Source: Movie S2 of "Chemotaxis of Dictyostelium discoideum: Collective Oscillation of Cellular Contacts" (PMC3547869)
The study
The authors starve Dictyostelium amebas, which then signal to one another with cAMP, and use electrical, acoustic and optical recordings to ask which changes in the cells alter the impedance of an electrode they sit on.

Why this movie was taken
Gold electrodes prevent TIRF imaging, so cells on glass were filmed by TIRF and, almost simultaneously, by bright field. The caption calls this file bright field, but its frames show bright cells on black, so it is probably the matching TIRF movie (Movie S1); this is unsure. Cells are strain AX2 HG1694, with free GFP throughout the cytosol, starved 5 h in buffer, at 8,000 cells per mm2. In TIRF, only GFP very near the glass glows, so brightness reports closeness to the surface; GFP level also differs between cells. One grey-scale panel, 60x objective, 121 frames covering 40 min (about 20 s apart, if evenly spaced). No clock or scale bar.

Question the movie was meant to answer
Does the cells' closeness to the glass change over time, and how do different cells compare?

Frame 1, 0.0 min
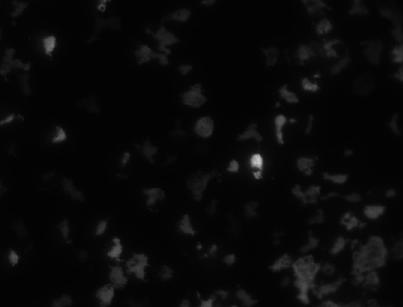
These are Dictyostelium amebas five hours into starvation, when the population normally shifts from feeding alone to signalling together. In other work, cells at this stage release cAMP in pulses every several minutes. Neighbours sense it through cAR1, make more through adenylyl cyclase, and pass it on, while a phosphodiesterase clears it. Each pulse also drives a burst of actin assembly and myosin II contraction, so a cell may briefly round up and then extend pseudopods. This experiment asks whether such shape changes move the ventral membrane toward or away from the glass, and whether cells do so together.

The free GFP marks cytosol lying within roughly 100-200 nm of the glass, so each patch is a contact footprint rather than a whole cell. Most footprints are irregular and lobed, as expected of crawling amebas with uneven attachment, while a few are compact and round. Dark gaps within some are probably vacuoles excluding GFP or spots where the membrane arches up. The cells are scattered, some in loose clusters, with no clear aggregation streams. One cell far outshines the rest, with a footprint split in two, but it may simply carry more GFP. Closeness is therefore best judged within each cell over time; one frame cannot show a cAMP response.

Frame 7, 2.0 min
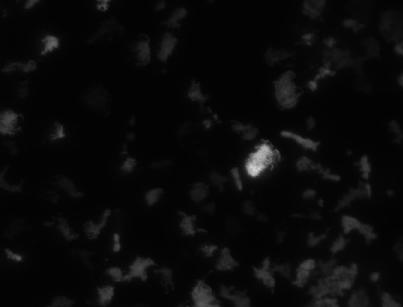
The amebas are remodelling their contact with the glass within tens of seconds, at first each on its own schedule. The brightest cell pulls its split footprint into one grainy patch, then spreads it about 3.5-fold, mostly between 0.7 and 1.7 min. GFP synthesis is too slow to explain this, so more of its ventral membrane has come within TIRF range, though its high brightness may still reflect extra GFP. The ragged, speckled margin suggests that membrane touches down in patches, probably pushed by Arp2/3-driven actin.

A cell at the left edge also broadens its narrow contact by 1.0 min, and another, up and to the right of the brightest cell, spreads from about 1.0 min onward. Meanwhile, the round footprint near the centre shrinks to small spots while bright-field images show the cell still in place, so it has lifted most of its underside rather than left, perhaps through myosin II contraction and loss of adhesion. Gains and losses balance until 1.7 min, with footprints covering a steady 14% of the field. At 2.0 min coverage reaches 16%, with footprints widening in several places at once, which may be the start of a shared response.

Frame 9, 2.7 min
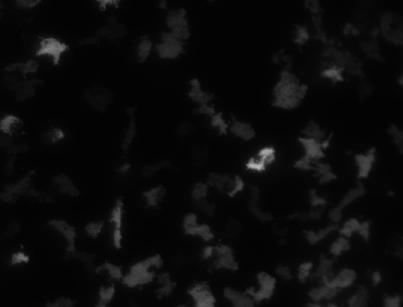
Cells all over the field now press onto the glass together, in the movie's first clear shared gain. Between 1.3 and 2.7 min about 60% of the cell-sized patches of contact grow and fewer than a quarter shrink, taking coverage of the field from 14% to 19%. The footprints gain area rather than brightness, so new ventral membrane is coming into range more than existing contact is tightening. The neighbour to the right of the brightest cell widens from a strip into a spiky sheet, the bright cell at upper left spreads into a star, and a narrow cell at lower left lengthens its contact. Pointed corners suggest actin-driven protrusion, and the overlap suggests a shared stimulus, perhaps a cAMP pulse, which is not imaged here.

The brightest cell does the opposite, giving back the contact it had just gained. At 2.3 min its footprint frays into specks at the edge facing that neighbour, and by 2.7 min a gap in the middle leaves two lobes joined by a bridge. Its GFP pool can hardly change this fast, so the ventral membrane has probably peeled back at the rim and arched up inside, perhaps through myosin II contraction or local actin loss; a vacuole could also make the gap. The left-edge cell also loses contact, so a minority opposes the trend.

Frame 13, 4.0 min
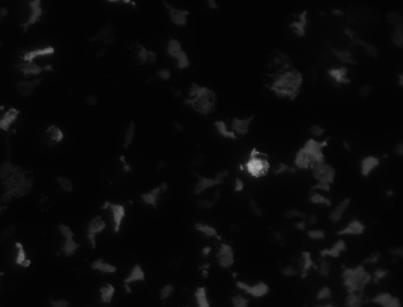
Across the field the contact gained a minute earlier is given up again, so the shared gain was brief, about 1.4 min wide at half height. Coverage falls from 19% to 14% by 4.0 min: the star-shaped cell narrows to a strip, the cell far to the right of the brightest loses its corners, and a broad sheet at lower left contracts to a small triangle. In other work, a sudden cAMP stimulus first removes actin from the contact area for some seconds, then brings a second actin peak there at about 20-25 s, with pseudopods [PMC3795335]. The shared gain fits that second phase better than the withdrawal fits the early cringe, which at 20 s per frame could be missed. Pseudopods retracting as the cells adapt, helped by myosin II, would explain the loss. A cell up and to the left of the brightest still spreads into a disc and its right-hand neighbour fills out, so not every cell follows.

The brightest cell swaps its two-lobed contact for one compact, rounded footprint, then starts reaching out again. The lobes merge by 3.0 min and the patch has rounded up by 3.7 min, which fits cortical tension drawing in its rim. Small contact spots beside it at 3.0-3.3 min vanish; by 4.0 min a lacy fringe touches down on the opposite side. These are probably brief pseudopod contacts, only the newer of which may hold.

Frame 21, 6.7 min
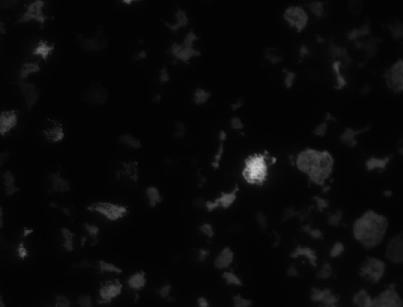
The population is between shared responses, with footprints covering a steady 13-14% of the field, while single cells keep gaining and losing contact. The brightest cell goes through another loss and regain, so its closeness to the glass is repeatedly reversible. Its fringe fills in by 4.3 min, but by 5.0 min the footprint has drawn in to a narrow wedge, which stays small until 5.7 min. Specks then touch down at one corner, and by 6.3-6.7 min the cell has respread into a broad, ragged patch. This fits contraction or detachment followed by renewed actin-driven spreading. Its broad phases now fall at 1.7, 4.3 and 6.7 min, about 2.5 min apart. That is shorter than usual cAMP pulse intervals, so the cell may be running its own actin-myosin cycle.

Some other cells flatten too: the cell at far right, below the brightest cell's level, turns from an irregular strip into a large smooth disc between 5.7 and 6.3 min. Bright-field images show it as one unusually wide, thin cell. Such even contact suggests little local pseudopod activity. The neighbour's tail-like contact disappears as its footprint rounds out, and its two lobes are a wide cell with a smaller one pressed against it. Two broad footprints above the brightest cell meanwhile shrink to small patches.

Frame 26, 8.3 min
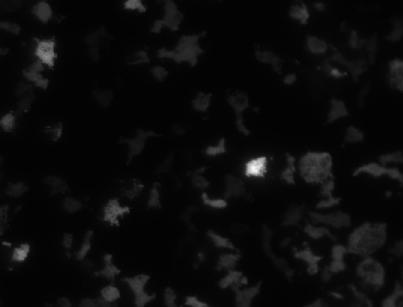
Cells across the field press onto the glass together again, as they did around 2.5 min. From about 7.3 min, the star-shaped cell at upper left spreads several-fold, the cells at top centre broaden, dim footprints fill in below the brightest cell's neighbour, and the cell to that neighbour's right extends a long, curved contact. Coverage rises from 14% to 21% and peaks at 8.0 min, about 5.3 min after the previous peak, with 60% of contact patches growing and only about one in eight shrinking. All four quarters of the field rise within about 20 s of each other. Lobed and pointed outlines suggest renewed pseudopod extension by Arp2/3 actin. A shared cAMP stimulus would explain the overlap, since other work finds waves every 5-10 min [PMC4938087], but cAMP is not imaged here.

The brightest cell does the opposite. Specks fringe its ends at 7.3 min, then its footprint shrinks steadily to a small angular block by 8.3 min, probably as its rim detaches under cortical tension. The left-edge cell also loses contact, while the neighbour and the far-right disc stay broad. A minority therefore stays out of a response that most cells share.

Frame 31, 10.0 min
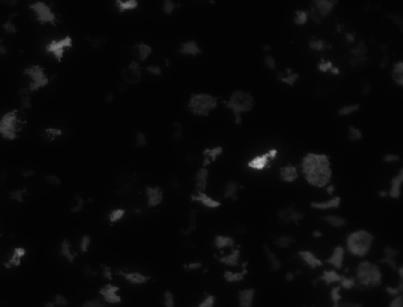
Most of the cells that pressed down together around 8 min now withdraw together, taking coverage of the field from 20% back to 13% by 10.0 min. From 8.7 to 9.3 min, the star-shaped cell at upper left shrinks to a spot, the top-centre cell narrows and then dwindles, and a ragged cell at lower left draws in to a small oval. The far-right disc also loses its corners and contracts. This fits pseudopods retracting and myosin II tension peeling back weakly held rims as a shared response ends. The earlier gain was followed in the same way by loss at 3-4 min, so the pattern has now run twice.

Some cells recover quickly: the star-shaped cell branches out again by 10.0 min. The left-edge cell and two cells above centre widen meanwhile, so a minority keeps its own timing.

The brightest cell stays small but probes. A thin contact on one side retracts after 9.3 min; on the other, a separate spot touches down at 9.7 min and joins the main footprint by 10.0 min, probably a pseudopod tip landing before the membrane behind it settles.

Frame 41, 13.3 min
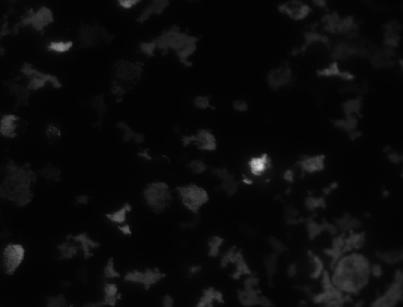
After a quiet stretch, cells across the field press onto the glass together for the third time. Coverage stays near 13-14% until 12.7 min, then climbs to 20% by 13.3 min. A lower-left cell and the cell at lower centre, which had drawn into compact footprints by about 12.3 min, respread, and broader contacts appear at top centre, upper right and lower right. The rise reaches its midpoint at about 13.0 min, 5.6 min after the previous one, which fits cAMP pulses though none is imaged. Those two cells tucked in before spreading, as a cringe would predict, but the population as a whole shows no dip beforehand.

The brightest cell spreads by 10.7-11.3 min, rounds up by 12.3 min, then lands small peripheral contacts. This broad phase comes about 4 min after its last, in the gap between shared gains. Its neighbour stays broad until late and then shrinks, and the two discs above centre dwindle, so a minority again differs.

At lower right, a large, thin cell spreads into a wide disc between 11.7 and 12.7 min; by 13.3 min adjoining footprints curve around it, suggesting crowded cells conforming to one another, not necessarily aggregating.

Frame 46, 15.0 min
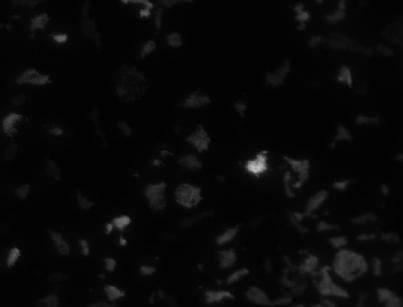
The shared gain runs to its height at 13.7-14.0 min and then most cells pull back together. Coverage peaks at just over 20%, about 5.8 min after the last peak, and falls to 13% by 15.0 min, with almost 60% of contact patches shrinking. The top-centre sheet breaks into two small patches by 14.3 min, a broad dim contact at the left edge fades, and the lower-left and lower-centre footprints draw in to ovals and strips. The crowded lower-right contacts also separate, so their close fit was temporary. Three matching rounds of gain followed by loss make chance overlap unlikely and strengthen the case for a shared cAMP trigger, though cAMP remains unseen.

This time the brightest cell nearly joins in. It spreads through a lacy rim by 14.0 min, fills in by 14.3 min, then shrinks by 15.0 min; patchy touchdown followed by closure suggests actin-driven spreading before myosin II tension peels the rim back. The star-shaped cell at upper left follows similar timing. The brightest cell's broad phases have now come about 2.7, 2.3, 4.3 and 3.3 min apart, so its own rhythm is irregular and its agreement here may be coincidence. A cell above centre widens and the disc below centre stays broad.

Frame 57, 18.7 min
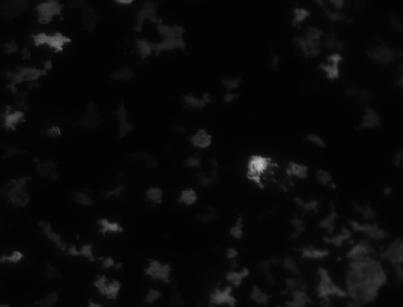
Withdrawal bottoms out, the cells idle, and a new shared gain begins only at the end. Coverage reaches its lowest point so far, 11%, at 15.7 min, just below the level between earlier responses, then hovers at 12-13.5% until 18.3 min before rising to 15.5% at 18.7 min. In the quiet stretch single cells act alone: a lower-left cell spreads into a spiky star by 16.3 min and holds it, and the top-centre sheet grows back gradually. By 18.7 min the star-shaped cell at upper left and an upper-right cell become broadly lobed, probably the leading edge of the next shared response. The timing is thus a long pause and an abrupt start rather than a staggered recovery.

The brightest cell keeps cycling through the pause. It is small at 15.3 min, broad at 16.3-17.0 min, dwindles by 18.0 min, then lands thin streaks toward its neighbour. With no shared response to follow, this spreading probably reflects its own actin-myosin cycle.

The neighbour's sheet fragments and stays small, and the paired discs below centre contract. At lower right, the large disc shrinks into a smaller, thicker cell while an adjoining cell flattens into a wider, thinner one.

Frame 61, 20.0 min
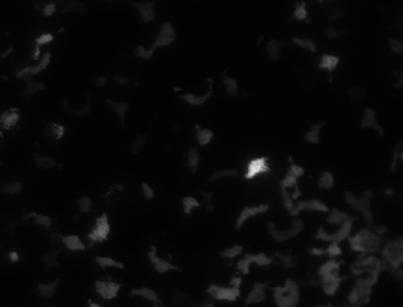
Most cells press onto the glass in a fourth shared gain, which peaks at 19.3 min, about 5.5 min after the last. Coverage climbs from 15.5% to 20% in 40 s, then falls to 16% by 20.0 min. It is strongest in the crowded lower-right quarter, where narrow, curved contacts nearly meet. From 19.0 min the brightest cell's neighbour gains thin contacts below its small patch, which close into a ring by 19.7 min and thicken into a chain by 20.0 min; bright-field images show several cell bodies there. Strips and crescents sharpen around it, as broad actin-rich fronts pressing down or crowding by other cell bodies could make.

The upper half reaches its height at 19.0 min and the lower half at 19.3 min, so the cells at upper left are already withdrawing while lower-right contact is still wide. The star-shaped cell there draws in to a small patch with a short tail. A delay of about 20 s could be a passing signal, but it is only one frame. The large lower-right disc narrows after 19.3 min while its contact stays mostly even.

The brightest cell's streaks toward its neighbour are gone by 19.0 min, so those contacts did not hold. Its footprint is broad at 19.0 min, near the shared peak, then shrinks to a compact wedge, probably under cortical tension.

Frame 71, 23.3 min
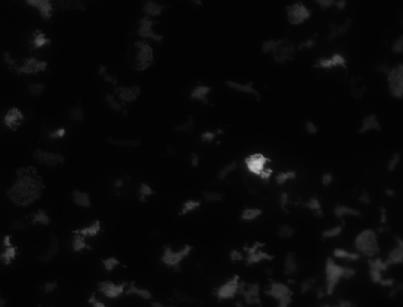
The withdrawal that had begun at upper left by 20 min completes in the lower half, and the population then rests. By 21.0 min coverage is down to 12%, where it stays, within about a percentage point, to 23.3 min. The lower-left star has drawn in to a crescent, the chain beneath the brightest cell's neighbour has broken into the separate cells that made it, and nearby curved contacts are thinning. The upper half loses its contact about 20-30 s before the lower half, which a travelling cAMP wave could explain, though no wavefront is visible.

Within the pause single cells still move. From about 21.7 min, broad dim discs settle at the left side and upper right, while lower-left and lower-centre cells grow spiky or forked contacts, probably actin-driven pseudopods. These are offset by losses elsewhere, and many lower-right contacts stay small, so they are individual movements rather than a shared recovery.

The brightest cell spreads through a lacy rim at 21.0-21.7 min, contracts to a pointed patch by 22.3-22.7 min and is broad again at 23.3 min. Its cycle of just over 2 min thus persists when the population is quiet.

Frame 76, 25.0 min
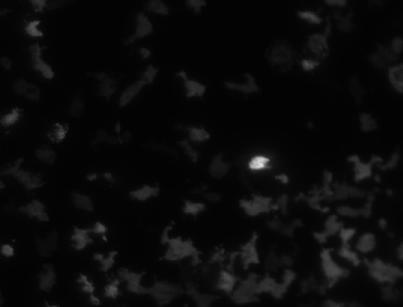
Cells across the field flatten onto the glass together in a fifth shared gain, matching the earlier ones in size. Coverage rises from 13% at 23.3 min to nearly 20% at 24.7-25.0 min, about 5.5 min after the previous peak. In the lower half, the small patch below the brightest cell becomes a broad lobed sheet, the forked lower-centre cell widens, a star-shaped contact appears at far right, and thin contacts at lower right expand until many nearly touch. Corners and spikes point to Arp2/3-driven pseudopods pressing membrane down in one burst. The regularity now fits shared cAMP pulses well, though cAMP is unseen; the merging contacts may be crowding rather than aggregation. The upper half starts about 20 s before the lower, as in the last round, so a fast wave crossing the field is possible but barely resolved.

The broad left disc meanwhile shrinks to a tapered patch, and the upper-right disc to a strip.

The brightest cell again differs: brief specks land at 24.3 min, then its footprint squares off and contracts by 25.0 min, just as its neighbours spread.

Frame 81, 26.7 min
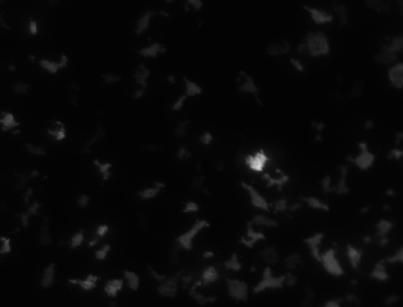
Cells give back the contact they had just gained, so the burst of flattening lasted little more than a minute. Coverage falls from nearly 20% to 12% by 26.3-26.7 min, with about 60% of contact patches shrinking. Between 25.3 and 26.0 min the crowded lower-right contacts thin and separate, which fits transient crowding better than aggregation. The far-right star loses its arms and becomes compact, while the broad sheets below the brightest cell and at lower centre narrow to strips by 26.3-26.7 min. Retracting pseudopods, with myosin II tension peeling back the rims, probably account for this. It follows the gain just as before, so it looks like the end of each shared response rather than a separate contraction that starts one.

Some cells differ: two ring-shaped contacts at upper right fill in as the central membrane settles, and a lower-left cell extends spikes.

The brightest cell again spreads while others withdraw. Specks land around it at 25.7 min, its footprint fills in by 26.0-26.3 min, and its rim is notched by 26.7 min. This peak is about 2.5 min after the last, still faster than the population. The small contact beside it opens into a lacy arc, probably a tentative actin-driven front.

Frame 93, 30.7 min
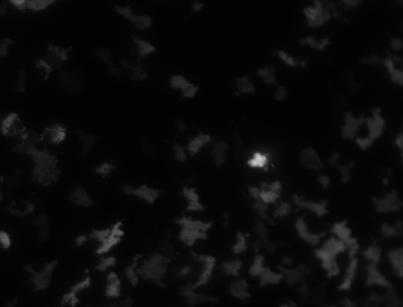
Cells flatten onto the glass together for the sixth time, with broad contact across the field by 30.7 min, about 5.7 min after the previous peak, so the population rhythm holds and fits shared cAMP pulses, still unseen. Coverage drifts up slightly to 14% at 28.3 min and eases back, then jumps from 13% at 29.7 min to nearly 20% at 30.7 min. The lower-centre cell is already broad by 28.7 min. Then a lower-right footprint joins a thin arm that arches and thickens, a dim disc settles at the left, and a lower-left cell becomes a spiky sheet, probably through Arp2/3-driven pseudopods. Bright-field images show that the lower-right arch is several cells touching, and that a ring at the right is two cells meeting around a gap.

The brightest cell broadens to a peak at 28.3 min, about 2.5 min after its last, then contracts to one of its smallest footprints while others spread. The lacy arc beside it shrinks to a spot by 28.7-29.3 min, so that front did not hold, before a broader contact forms nearby.

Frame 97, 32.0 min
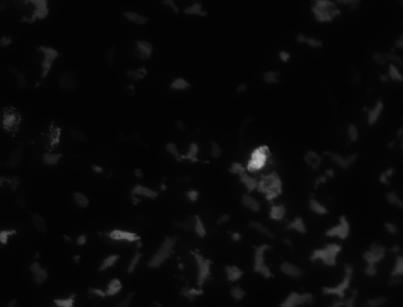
Contact holds near its height until 31.0 min, then cells across the field peel off the glass together, taking coverage from 19% to 13% by 32.0 min. The broad lower-centre sheet first loses its spikes, then narrows steadily to a thin strip between 31.0 and 32.0 min, while the cell above it draws in to a spot. Loss from the rim inward fits retracting pseudopods and myosin II tension overcoming weak adhesion. The repeated order of gain, then loss strengthens the case for shared cAMP pulses, still unseen. The lower-right arch splits into the separate cells that made it by 31.3 min, and the two cells of the ring at the right part and leave a strip and a spot.

Not all contact is lost: the lower-left spiky sheet and a nearby dim disc become elongated strips, perhaps as those cells polarise.

The brightest cell again opposes the trend. Its footprint grows three prongs by 31.3 min, then fills in to a large oval by 32.0 min and is still growing, probably by actin-driven spreading, nearly 4 min after its last peak. The cell just below it also fills out.

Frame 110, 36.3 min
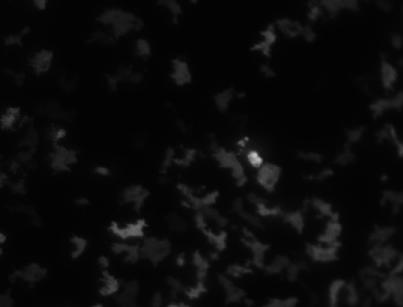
After a pause, cells across much of the field press onto the glass almost at once, starting a seventh shared gain. Coverage bottoms at 12% near 32.7 min, stays at 13-14% to 35.7 min, then leaps to 17% at 36.0 and 20% at 36.3 min. A spiky lower-centre footprint rounds up at 35.7 min and a narrow pair above it thins, perhaps a brief cringe, but total contact does not dip. Then cells at left, upper left and lower right broaden together, many with forks and corners that suggest Arp2/3-driven pseudopods. The onset comes about 5.7 min after the last and is as abrupt as earlier ones. Most of the field rises within about 20 s, which favours a shared, probably cAMP, trigger over chance.

In the pause, a large, thin cell spreads at lower right between 33.0 and 34.3 min, so such wide discs form on their own schedule.

The brightest cell stays out of step. It keeps spreading to 33.0 min, then its ragged rim withdraws, leaving a crescent against the cell below it and a small spot by 35.0 min, its smallest contact in the movie so far. A hooked arm touches down at 35.7 min, but only separate specks remain beside a compact patch by 36.3 min, so that protrusion holds only in fragments. The cell below keeps broad, even contact throughout.

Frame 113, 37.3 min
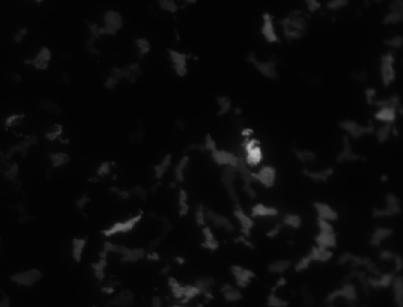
The shared gain tops out at 36.7 min, 6 min after the last peak, and many cells, most clearly in the lower half, then begin to give it up. Coverage reaches 21%, about as high as in any round, and is down to 17% by 37.3 min. The bright forked cell at lower left loses its corners by 36.7 min and narrows to a thin strip by 37.3 min, while the dim disc below it fades. Branched contacts at lower centre thin and part into the separate cells that made them. Myosin II tension peeling back the rims could explain this; bright-field images show the lower-left cell's whole body drawn out into a strip rather than rounded, so it may also be polarising. The large lower-right arc, made of at least three cells, keeps its contact, and upper-right cells peak late, at 37.0 min, with a far-right cell pressing down by 37.3 min, so the withdrawal is not uniform.

The brightest cell gains contact at last alongside the others. Its specks fuse into a short rod by 36.7 min and its main footprint grows toward it, so the protrusion has re-established contact. A dark notch remains where membrane may still arch up. The contact of the cell below shrinks.

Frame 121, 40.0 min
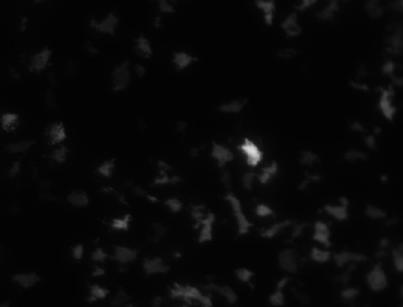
The withdrawal finishes at about 38.7 min, with coverage back to 12%, and cells then rest with small contacts until the movie ends. The large lower-right arc, which had held on, splits by 38.3 min into the several cells that made it, so they peel off about a minute after the others. The bright lower-left strip shortens to a small spiky patch, and bright-field images show its body rounding too, which suits continued contraction and weakens the idea that this cell was polarising. Many other bodies, however, are lengthened at this point, so withdrawal is not a general rounding up. A lower-centre cell elongates its contact from about 39 min, and two grainy footprints at left fill in. At the same spacing the next shared gain would fall near 42 min, outside the movie.

The brightest cell absorbs its rod-shaped contact by 37.7 min, confirming that the protrusion held. A thin streak then touches down toward the cell below, and the footprint fills to a grainy oval by 39.0 min before tightening into a wedge, probably under cortical tension. The cell below dwindles, then puts out a small arm.

Overall, closeness is reversible in each cell and shared by most of them every 5-6 min; the cAMP cause remains inferred.

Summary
Starved *Dictyostelium* amebas press their ventral membrane onto the glass together, in seven abrupt bursts that peak at 2.7, 8.0, 13.8, 19.3, 24.8, 30.8 and 36.7 min, and then peel it away. The period is 5.7 min (range about 5.3-6). Each burst lifts footprint coverage from about 13% of the field to 19-21%, rises within a minute, lasts 1.2-1.6 min at half height and is followed by a quiet pause. Footprints gain area rather than brightness. In each burst 55-65% of contact patches grow and about 10-25% shrink, so most cells join and a minority does not. Bright-field images of the same field lose cell contrast at every burst, as expected if cells thin and flatten, so the rhythm is not a TIRF illumination artefact.

Spiky, forked margins suggest Arp2/3-driven pseudopods, and loss from the rim suggests myosin II tension, though neither protein is imaged. Other work finds cAMP waves every 5-10 min [PMC4938087] and, after a cAMP step, an actin peak in the contact area with pseudopods [PMC3795335]. The bursts fit that phase. No dip precedes them, though a cringe of some seconds could fall between frames, and bodies are on average longer, not rounder, during withdrawal. Crowded contacts merge and separate again, and no aggregation streams form.

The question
Yes: closeness changes over time in single cells and, rhythmically, in the population. Cells differ in amplitude, in how long contact lasts and in whether they join. All quarters of the field share the rhythm. In the later bursts the upper left leads the lower right by 10-20 s, less than a frame; a fast wave could do this, but its direction and speed cannot be measured here. The brightest cell is an exception, with no fixed phase: it spreads near the bursts at 14 and 19 min but is near its smallest at 25 and 30.7 min.

Absolute closeness cannot be compared between cells because GFP levels differ. The movie shows neither cAMP nor impedance, so it cannot establish what drives the rhythm or its electrical effect.

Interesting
1. The brightest cell spreads every 2-4.3 min (mostly 2-2.7 min) from the start to 28.3 min, about twice as fast as the population, including during the pauses. It may run an intrinsic actin-myosin cycle, or respond weakly to shared signals. Its cycling is clear; the cause is uncertain, and this is one cell. Test: film an actin reporter and a cAMP sensor together, with and without caffeine, which stops cAMP oscillations [PMC6478855].

2. Contact often begins as specks or lacy fringes that either fill in (14.0-14.3, 37.3-37.7 min) or vanish (3.3, 19.0 min). Touchdown may be provisional until adhesion stabilises it. I am fairly confident of the pattern, less of the mechanism. Test: faster TIRF with membrane and adhesion markers. Talin-null cells alone may be a poor test, because starved ones keep their adhesion while wild-type cells lose most of theirs [PMC4172474].

3. Large, smooth discs at lower right (6.7-8.3, 12.7-15, 18.7-19.7 and again near 34 min) are single, very wide and thin cells in bright field. They come and go, and can spread or contract outside the bursts. They may be large multinucleate cells, or cells less responsive to the shared signal. Confidence is low. Test: nuclear labelling and tracking with interference reflection.

